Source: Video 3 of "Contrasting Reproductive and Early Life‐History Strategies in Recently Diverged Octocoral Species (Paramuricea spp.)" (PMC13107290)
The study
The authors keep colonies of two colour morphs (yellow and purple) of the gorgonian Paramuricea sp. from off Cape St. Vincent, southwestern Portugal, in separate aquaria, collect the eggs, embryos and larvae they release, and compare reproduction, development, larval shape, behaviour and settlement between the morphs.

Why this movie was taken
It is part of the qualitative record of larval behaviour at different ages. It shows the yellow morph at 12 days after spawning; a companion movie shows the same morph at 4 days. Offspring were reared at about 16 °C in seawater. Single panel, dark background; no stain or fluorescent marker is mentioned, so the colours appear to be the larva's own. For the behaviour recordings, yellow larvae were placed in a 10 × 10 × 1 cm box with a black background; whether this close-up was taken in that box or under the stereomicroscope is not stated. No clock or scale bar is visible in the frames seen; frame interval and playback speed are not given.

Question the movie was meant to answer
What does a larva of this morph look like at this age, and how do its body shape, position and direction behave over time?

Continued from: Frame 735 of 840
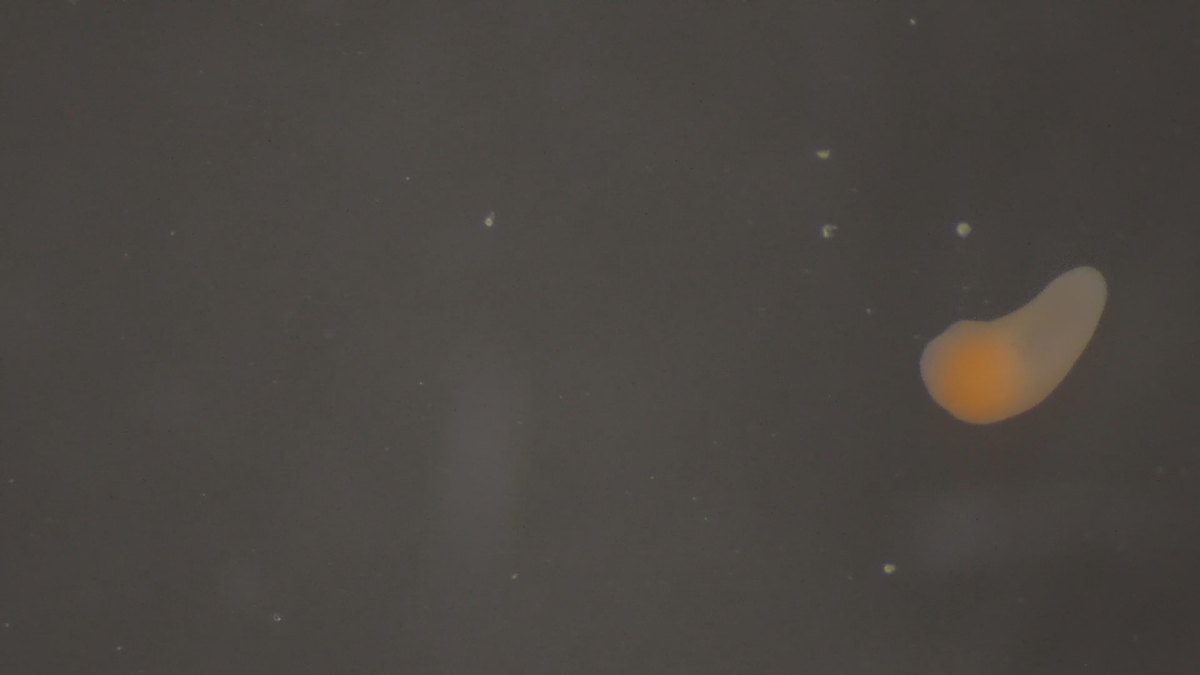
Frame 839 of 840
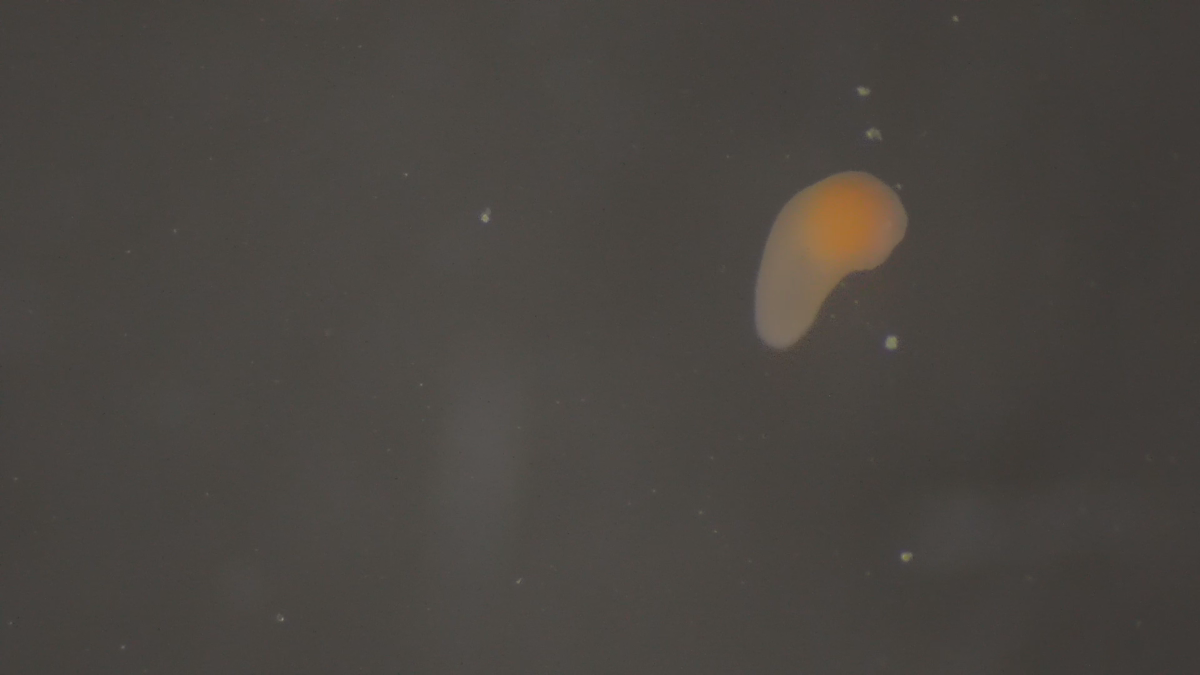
The planula ends the movie still circling, swinging roughly another 160° toward the same flank, or about 1350° since the start (three and three-quarter laps). Its turn rate stays near 1.6° per frame, but visible forward pace falls to about two-thirds of its earlier value, so it ends on a tighter circle.

Its outline also keeps shortening, to about 12–13% below its length before frame 627. The pale rear loses about a fifth of its visible length, while the rounded pigmented front hardly changes and neither part thickens. A rear end tilting toward or away from the viewer would look like this; contraction should have fattened it. The bend stays shallow, with no renewed hook, so turning does not rely on a deepening concavity.

Two particles ahead are pushed outward, the nearer faster, without any visible avoidance. The trailing particle circles inside the larva's path at the same angular rate, its gap narrowing by about 15%, and a fainter speck farther in also turns in step. A mucus strand carrying both would explain this; an eddy turning exactly with the larva is less likely but possible.

The body remains polarised; the movie shows neither attachment nor metamorphosis.

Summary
The planula drives itself with its broad, pigmented end leading, probably by ectodermal cilia too fine to see. Particles passing the narrow rear are pushed backward (between frames 37 and 61, 127 and 151, and 287 and 299), as ciliary flow along the body would predict. It circles with one flank always inside, and until about frame 627 it does so as an almost fixed comma: length varies by only about 5%, and no bending stroke accompanies the turn.

It completes a full circle near frames 219, 451 and 675, and by frame 839 has turned about 1350° in the same direction. Turning slows from about 1.65° to 1.25° per frame by frame 485, then rises abruptly to about 1.75° by frame 509, just as a trailing particle falls behind. After frame 627 the outline shortens by 12–13% and straightens without widening, and visible pace falls by about a third while the turn rate holds; the larva is probably tilting out of the viewing plane. It shows no visible avoidance, feeding, attachment or metamorphosis. Real durations and speeds are unknown.

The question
The movie answers clearly for this individual, but only partly for the morph. At 12 days the larva is an elongated, curved planula with a broad leading end, a narrower pale rear, and pigment concentrated just behind a clearer tip (frames 1 and 203). Its shape is strikingly steady for most of the movie, changing mainly in the late shortening and straightening (frames 627–839). Its position loops within a small area, meeting the same particles on successive laps, and its heading rotates one way without reversal. In the companion movie, a 4-day larva of this morph is rounder, varies repeatedly in outline and swims in short zigzags. In another octocoral, planulae also became more elongated between days 4 and 14 (PMC8340903). One larva, without scale, clock or depth, cannot establish typical size, speed, swimming height or settlement readiness.

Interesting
1. The larva turns one way for three and three-quarter laps. The depth of its visible bend does not track its turning: the bend was deepest near the slowest turning and shallow late on, when the rate was normal. Uneven ciliary beating, a fixed body asymmetry, or confinement near a surface could be responsible. I am sure of the turning, unsure of its cause. Three-dimensional tracking of many larvae, near and away from surfaces, with muscle relaxation and high-speed imaging of cilia, would separate these.

2. Pigment stays at the leading end, which is normally aboral in cnidarian planulae (PMC12225738). It could mark maternal reserves or a regional tissue specialisation. I am confident of its location, but not of its function. Sections, lipid staining and oral–aboral gene markers could test this, with follow-up through settlement.

3. One particle holds its place behind the inner side of the rear for two laps, at a gap of 0.2–0.3 body length, then slips back (frames 493–557) and afterwards circles inside the loop in step with the larva. A free particle inside the second loop hardly moved, so mucus is the better explanation; my confidence is moderate, because other particles also follow late in the movie. In other planulae, mucus has been proposed to slow larvae at surfaces and aid adhesion (PMC12225738). Its drag may even have slowed the turn before frame 490, but that is a guess from one event. Lectin staining of mucus and particle-tracking flow maps would test both ideas.

